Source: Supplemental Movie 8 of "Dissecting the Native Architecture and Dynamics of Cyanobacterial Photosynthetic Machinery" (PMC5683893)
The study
The authors fuse eGFP to one photosynthetic complex at a time (photosystem I, photosystem II, cytochrome b6f or ATP synthase) in the rod-shaped cyanobacterium Synechococcus elongatus PCC 7942, and use live imaging to study where each complex sits in the thylakoid membranes and how it moves, including with intense red light.

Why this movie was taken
It is the recording without red light treatment for the cytochrome b6f strain, to be compared with a matching recording after a 1.5 min exposure to a 633 nm laser. eGFP is fused to the PetA subunit at its native locus. One merged panel of several cells: green is taken to be eGFP (cytochrome b6f) and red chlorophyll fluorescence, which marks thylakoid membranes; overlap looks yellow. Confocal imaging, optical section about 2 µm thick. Recorded for 12 min, played at 15 frames per second; frame interval not stated. No clock or scale bar.

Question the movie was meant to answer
How do the eGFP and chlorophyll signals behave within each cell over several minutes without red light treatment?

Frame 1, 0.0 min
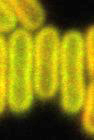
Each rod is a Synechococcus elongatus cell, whose thylakoids are known to form a few concentric sheets just inside the cell envelope, surrounding a central cytoplasm that holds DNA and carboxysomes. Within these sheets, photosystem II reduces plastoquinone. Cytochrome b6f oxidises the resulting plastoquinol, passes electrons through a small lumenal carrier toward photosystem I, and moves protons into the lumen, building the gradient that drives ATP synthase. In cyanobacteria it also serves respiration and cyclic electron flow, so where it sits could affect the route electrons take. Here eGFP on PetA (cytochrome f) reports the complex, while chlorophyll marks the membranes; without the red-light treatment, the recording tests whether their distributions hold steady.

At the start, cytochrome b6f lies within the peripheral thylakoids: PetA-eGFP and chlorophyll together outline the long sides and ends of the three whole cells. The dimmer signal over their centres probably comes largely from membranes above and below, since the section is thicker than these cells typically are. PetA-eGFP is stronger in some stretches of the side membranes, suggesting uneven distribution, though single complexes are far below resolution. Its balance with chlorophyll also differs between neighbours, perhaps through differing complex or pigment content, or focus. No cell is visibly constricting to divide.

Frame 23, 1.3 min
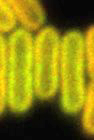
Cytochrome b6f keeps its overall arrangement over this first 1.3 min: PetA-eGFP and chlorophyll still outline the sides and ends of the three whole cells together, with no lasting build-up at a pole or loss from one side. That steadiness does not mean the complexes are immobile, because they could exchange places along the membrane without changing the average.

The finest PetA-rich stretches do not stay put. In the longer cell beside the middle one, they switch sides and positions between images about 7 s apart, which noise and blocky compression could produce. A broader pattern does survive averaging: that cell's ends stay roughly 5% more PetA-weighted than its sides. This need not be uneven placement of the complex, because chlorophyll light blurring in from close neighbours would weight the sides toward chlorophyll. Differences between cells also persist: the middle cell remains 4-6% more chlorophyll-weighted than its whole neighbours, which fits a difference in complex or pigment content, though focus could contribute. The cell outlines hold, as expected for an organism that takes hours to divide.

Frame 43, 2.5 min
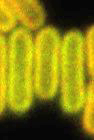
Cytochrome b6f again holds its arrangement: PetA-eGFP and chlorophyll still trace the side membranes and ends of all three whole cells together, with no progressive shift toward a pole or one side. The cells richer in chlorophyll relative to PetA-eGFP, including the partly visible ones at the edge beyond the row, also stay that way, although the middle cell's contrast with its neighbours varies.

In the long cell on the other side of the middle one, PetA-rich stretches appear on one side membrane, fade and reappear elsewhere between successive images. Diffusion within the membrane should blur a patch gradually rather than relocate it, so noise and compression remain the likelier cause. By contrast, a dim area inside this cell near one end persists throughout. It is probably central cytoplasm with less thylakoid signal above and below it, perhaps because the cell is slightly tilted; without a DNA or carboxysome marker, its contents are unknown.

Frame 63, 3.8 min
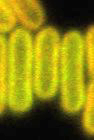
Cytochrome b6f shows no large net redistribution over this interval: PetA-eGFP and chlorophyll still trace the sides and ends of the three whole cells, and the partly visible edge cells remain more chlorophyll-weighted. A slow, small change is emerging in all three whole cells. Their centres began with almost the same PetA-to-chlorophyll balance as their side membranes, and are now 2-4% more PetA-weighted. Chlorophyll has weakened slightly in the centre relative to the sides, so this is not simply cytochrome b6f moving inward; a slow focus change or differing behaviour of the two fluorophores could produce it.

Bleaching cannot be judged, because overall brightness of each marker is the same in every image, as if the images had been rescaled. The imaging light drives no obvious reorganisation so far. In cyanobacteria, the respiratory complex NDH-1 is known to redistribute when the redox state of plastoquinone changes, but over 10-30 min [PMC3896814]. Cytochrome b6f shares that pool, yet a response that slow would not be expected to be complete by 3.8 min, so its absence here says little.

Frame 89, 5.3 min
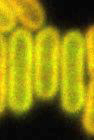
Cytochrome b6f remains in much the same arrangement: through 5.3 min, PetA-eGFP and chlorophyll still outline the side membranes and ends of all three whole cells, and neither marker gathers at a pole or along one side. PetA-rich spots, including those in the long cell nearest the right-hand edge cells, come and go between images without spreading or travelling, so they still give no evidence of moving complexes.

The PetA-weighted centre is now clearest in that cell, about 5% relative to its side membranes, and about 3% in the other two. In the two long cells, PetA-eGFP itself keeps almost the same centre-to-side balance as at the start while chlorophyll has become weaker in the centre. That argues against eGFP cut free from PetA filling the cytoplasm, which should raise its central signal; a slow focus difference between the markers or a local change in chlorophyll fluorescence fits better. The dim area near one end of the other long cell also persists, suggesting that its internal layout and tilt have changed little.

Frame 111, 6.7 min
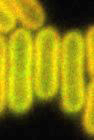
Cytochrome b6f keeps its peripheral arrangement through 6.7 min: PetA-eGFP and chlorophyll still trace the sides and ends of all three whole cells, and the edge cells stay more chlorophyll-weighted. The middle cell is changing slowly: its PetA-eGFP has risen by about 2% relative to the rest of the field since 5.3 min, mostly narrowing its gap from its neighbours, while its chlorophyll is nearly unchanged. That is probably too small and quick for new complexes, and focus drift is possible.

In the long cell on the far side from the right-hand edge cells, a PetA-rich band now crosses both a side membrane and the interior near mid-length. It was absent one image earlier and had no visible precursor, so noise or compression explains it better than complexes gathering there. The PetA-weighted centres persist in all three cells, at 3-4% on average despite flicker, so a shared cause is more likely than a feature of one cell. Elsewhere, crowded cyanobacterial thylakoids are known to hold photosystem II nearly immobile while phycobilisomes diffuse [PMC3896814]. Cytochrome b6f may also be constrained, but a stable average cannot show that; photobleaching recovery could.

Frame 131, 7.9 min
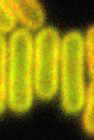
Cytochrome b6f stays in its peripheral layout through 7.9 min: PetA-eGFP and chlorophyll still trace the sides and ends of all three whole cells, and the edge cells remain more chlorophyll-weighted. The PetA-rich band across the first long cell was gone by the next image, with no spread along the membrane, which supports noise or compression over complexes gathering. That cell's PetA-richer side also switches between images.

The PetA-weighted centre remains in all three whole cells, now 4-5% relative to their side membranes. Its slow growth since the start and its presence in every whole cell favour a shared cause, such as focus or differing bleaching, over a local gathering of complexes.

State transitions, known to rebalance energy between the photosystems over about 1-5 min [PMC3896814], can alter chlorophyll fluorescence. A uniform change could not be seen here because each image's brightness appears rescaled. In this species, state transitions were found to act evenly through the cell [PMC8154081], so on their own they would not readily explain chlorophyll weakening mainly at the centre. New PetA synthesis and growth are probably too slow to matter here.

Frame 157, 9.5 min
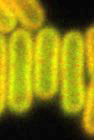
Cytochrome b6f still shows no large net redistribution at 9.5 min: PetA-eGFP and chlorophyll trace the sides and ends of all three whole cells, and the dim area near one end of the first long cell is still recognisable, though its contrast varies.

In the long cell nearest the right-hand edge cells, a PetA-rich patch inside one end brightens and fades between images, but that end has stayed 5-7% more PetA-weighted than at first on average since about 7 min. Chlorophyll there has fallen while PetA-eGFP is almost unchanged, so the shift is not evidence of cytochrome b6f clustering; chlorophyll fluorescence, focus or tilt is more likely involved.

The edge cells remain chlorophyll-weighted. Thylakoid complexes cannot pass between separate cells, so a real difference in their content would change only through synthesis, breakdown and growth, probably over hours. The middle cell now differs little from its whole neighbours: its PetA-eGFP has risen about 5% relative to the rest of the field while its chlorophyll has barely changed. That weakens my earlier suggestion that its composition is distinct, and focus drift or rescaling may account for it.

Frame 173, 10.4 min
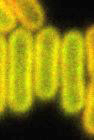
Cytochrome b6f holds its peripheral layout through 10.4 min: PetA-eGFP and chlorophyll still trace the sides and ends of all three whole cells, and the edge cells remain more chlorophyll-weighted. In the long cell nearest the right-hand edge cells, the end opposite the lastingly PetA-weighted one, and part of a side membrane, now look PetA-richer, but neither enrichment builds up over the preceding images, so I would not read this as complexes moving to that pole.

The first long cell's dim area still lies near the same end, about a tenth darker than the rest of its interior. Its centre looks grainier, but is no dimmer along its middle than in the neighbouring images, so the thylakoid layout has not visibly changed.

A complex diffusing as readily as phycobilisomes could probably spread along much of a cell within minutes. The steady average therefore fits either mobile complexes with no favoured site or complexes held in an already even arrangement; this untreated recording cannot separate them.

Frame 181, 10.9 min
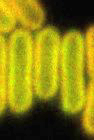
Cytochrome b6f again shows no large net redistribution: PetA-eGFP and chlorophyll still trace the sides and ends of all three whole cells, and the edge cells stay more chlorophyll-weighted. In the long cell nearest them, the brief enrichment seen at 10.4 min is gone by the next image. The opposite end remains PetA-weighted, as it has since about 7 min; which of its sides looks richer still changes between images. Complexes need not have crossed the cell, because that end was already PetA-weighted before the other brightened. In the first long cell, the dim interior stays near its usual end.

The middle cell's side facing the first long cell looks chlorophyll-weighted in several images. Narrow gaps between neighbours look similar, so chlorophyll's longer-wavelength light, which blurs more widely, probably contributes where cells lie close together. A side-specific loss of cytochrome b6f is therefore not established.

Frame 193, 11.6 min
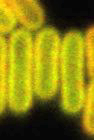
Cytochrome b6f stays close to the arrangement it started with: at 11.6 min, PetA-eGFP and chlorophyll still trace the sides and ends of all three whole cells, the edge cells remain chlorophyll-weighted, and the first long cell keeps its dim area near the usual end.

In the middle cell, PetA-richer spots recur near one end, just inside the side facing the other long cell. Single spots change shape without a steady direction, but the end as a whole has been about 5% more PetA-weighted since 6-7 min than over the first few minutes. Most of that follows the rise in the whole cell, so a small extra local enrichment is possible but not established.

Electron transport was probably not idle, because the imaging lasers can themselves excite pigments. Nearly 12 min of such light caused no visible large-scale relocation of cytochrome b6f. Elsewhere, photosystem II takes about 8 min to redistribute after intense red light [PMC3896814], so a comparably fast response should fit within this recording. In the red-treated recording, a convincing response would have to persist and exceed both the flicker and the slow drift of a few per cent seen here; subtler rearrangements could go unseen.

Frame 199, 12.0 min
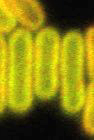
Cytochrome b6f finishes the recording with no large net redistribution: PetA-eGFP and chlorophyll still trace the sides and ends of all three whole cells, and the right-hand edge cells remain chlorophyll-weighted. In the middle cell, the PetA-richer spots near one end weaken after 11.6 min, and one place holds a small, dim spot instead. The end as a whole is still more PetA-weighted than in the first minutes, so a fixed cluster is unlikely, but the slow drift has not reversed.

In the first long cell, the side membrane away from the middle cell shows a PetA-richer stretch below mid-length that is strongest at 11.9 min and weaker at 12.0 min. It neither travels nor spreads along the membrane, so it adds no evidence of complexes moving.

The most economical reading is that thylakoid layout and cytochrome b6f placement stay stable to within a few per cent for 12 min without red treatment. The cell centres end about 5% more PetA-weighted relative to their sides than they began, mainly through weaker central chlorophyll in the long cells. Individual complexes may still have exchanged places, and because no measure of electron flow was recorded, stable placement does not show that its route stayed constant.

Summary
Synechococcus elongatus carries out photosynthetic electron transport in thylakoid sheets beneath its cell envelope. Cytochrome b6f oxidises plastoquinol, passes electrons toward photosystem I and pumps protons that help drive ATP synthesis. It also serves respiration and cyclic flow, so its placement could influence electron routes.

At 0.0 min, PetA-eGFP (cytochrome b6f) and chlorophyll together outlined the sides and ends of three whole cells, with dimmer interiors. That layout held at 3.8, 7.9, 10.4 and 12.0 min, and no cell visibly constricted to divide. Small PetA-rich stretches came and went: a band crossing one long cell at 6.7 min was gone by the next image. Beneath this flicker, slow changes of a few per cent built up. The cell centres became about 5% more PetA-weighted relative to their sides, one end of the long cell nearest the right-hand edge cells became PetA-weighted from about 7 min, and the middle cell came to resemble its whole neighbours. The right-hand edge cells stayed chlorophyll-weighted. Thylakoid layout and average cytochrome b6f placement therefore appear stable to within a few per cent, although individual complexes may have exchanged places unseen.

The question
Without red treatment, PetA-eGFP and chlorophyll keep the same peripheral arrangement in each whole cell for 12 min. Neither marker progressively gathers at a pole or leaves one side on a large scale, as 0.0, 3.8, 7.9, 10.4 and 12.0 min show. Their balance does drift: by 3.8 min the centres of all three cells are 2-4% more PetA-weighted than their sides, and by 7.9 min 4-5%. In the two long cells this comes from weaker central chlorophyll, while PetA-eGFP keeps nearly the same centre-to-side balance, so it is not evidence of cytochrome b6f moving inward.

The movie answers the question partly: clearly for large-scale distribution, but not for small clusters or molecular mobility, because the merged images are noisy and compressed. Overall brightness is constant in every image, as if rescaled, so bleaching and uniform intensity changes cannot be judged. It cannot show the effect of red light without the matching recording.

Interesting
First, the right-hand edge cells remain chlorophyll-weighted throughout. They may contain less cytochrome b6f per chlorophyll, though uneven illumination or focus could contribute. I am confident of the pattern, less so of its cause. Moving these cells to the field centre and measuring separate channels through their full depth would test it.

Second, the middle cell starts 4-6% more chlorophyll-weighted than its whole neighbours on average, but nearly matches them by 9.5 min. Its PetA-eGFP rises about 5% relative to the rest of the field while its chlorophyll barely changes, so a state transition lowering chlorophyll fluorescence is not supported. Focus drift or uneven bleaching with rescaling is more likely than new complexes. I am fairly confident of the drift, but not its cause. Unscaled channels, focus stacks and lower imaging light would help separate these explanations.

Third, the long cell farthest from the right-hand edge cells keeps a dim interior near one end, about a tenth darker than the rest of its centre in nearly every image. This may be a stable thylakoid-poor cytoplasmic region, or tilt. I am sure that it persists, but not what it contains. Optical sections with DNA and carboxysome markers would test this.

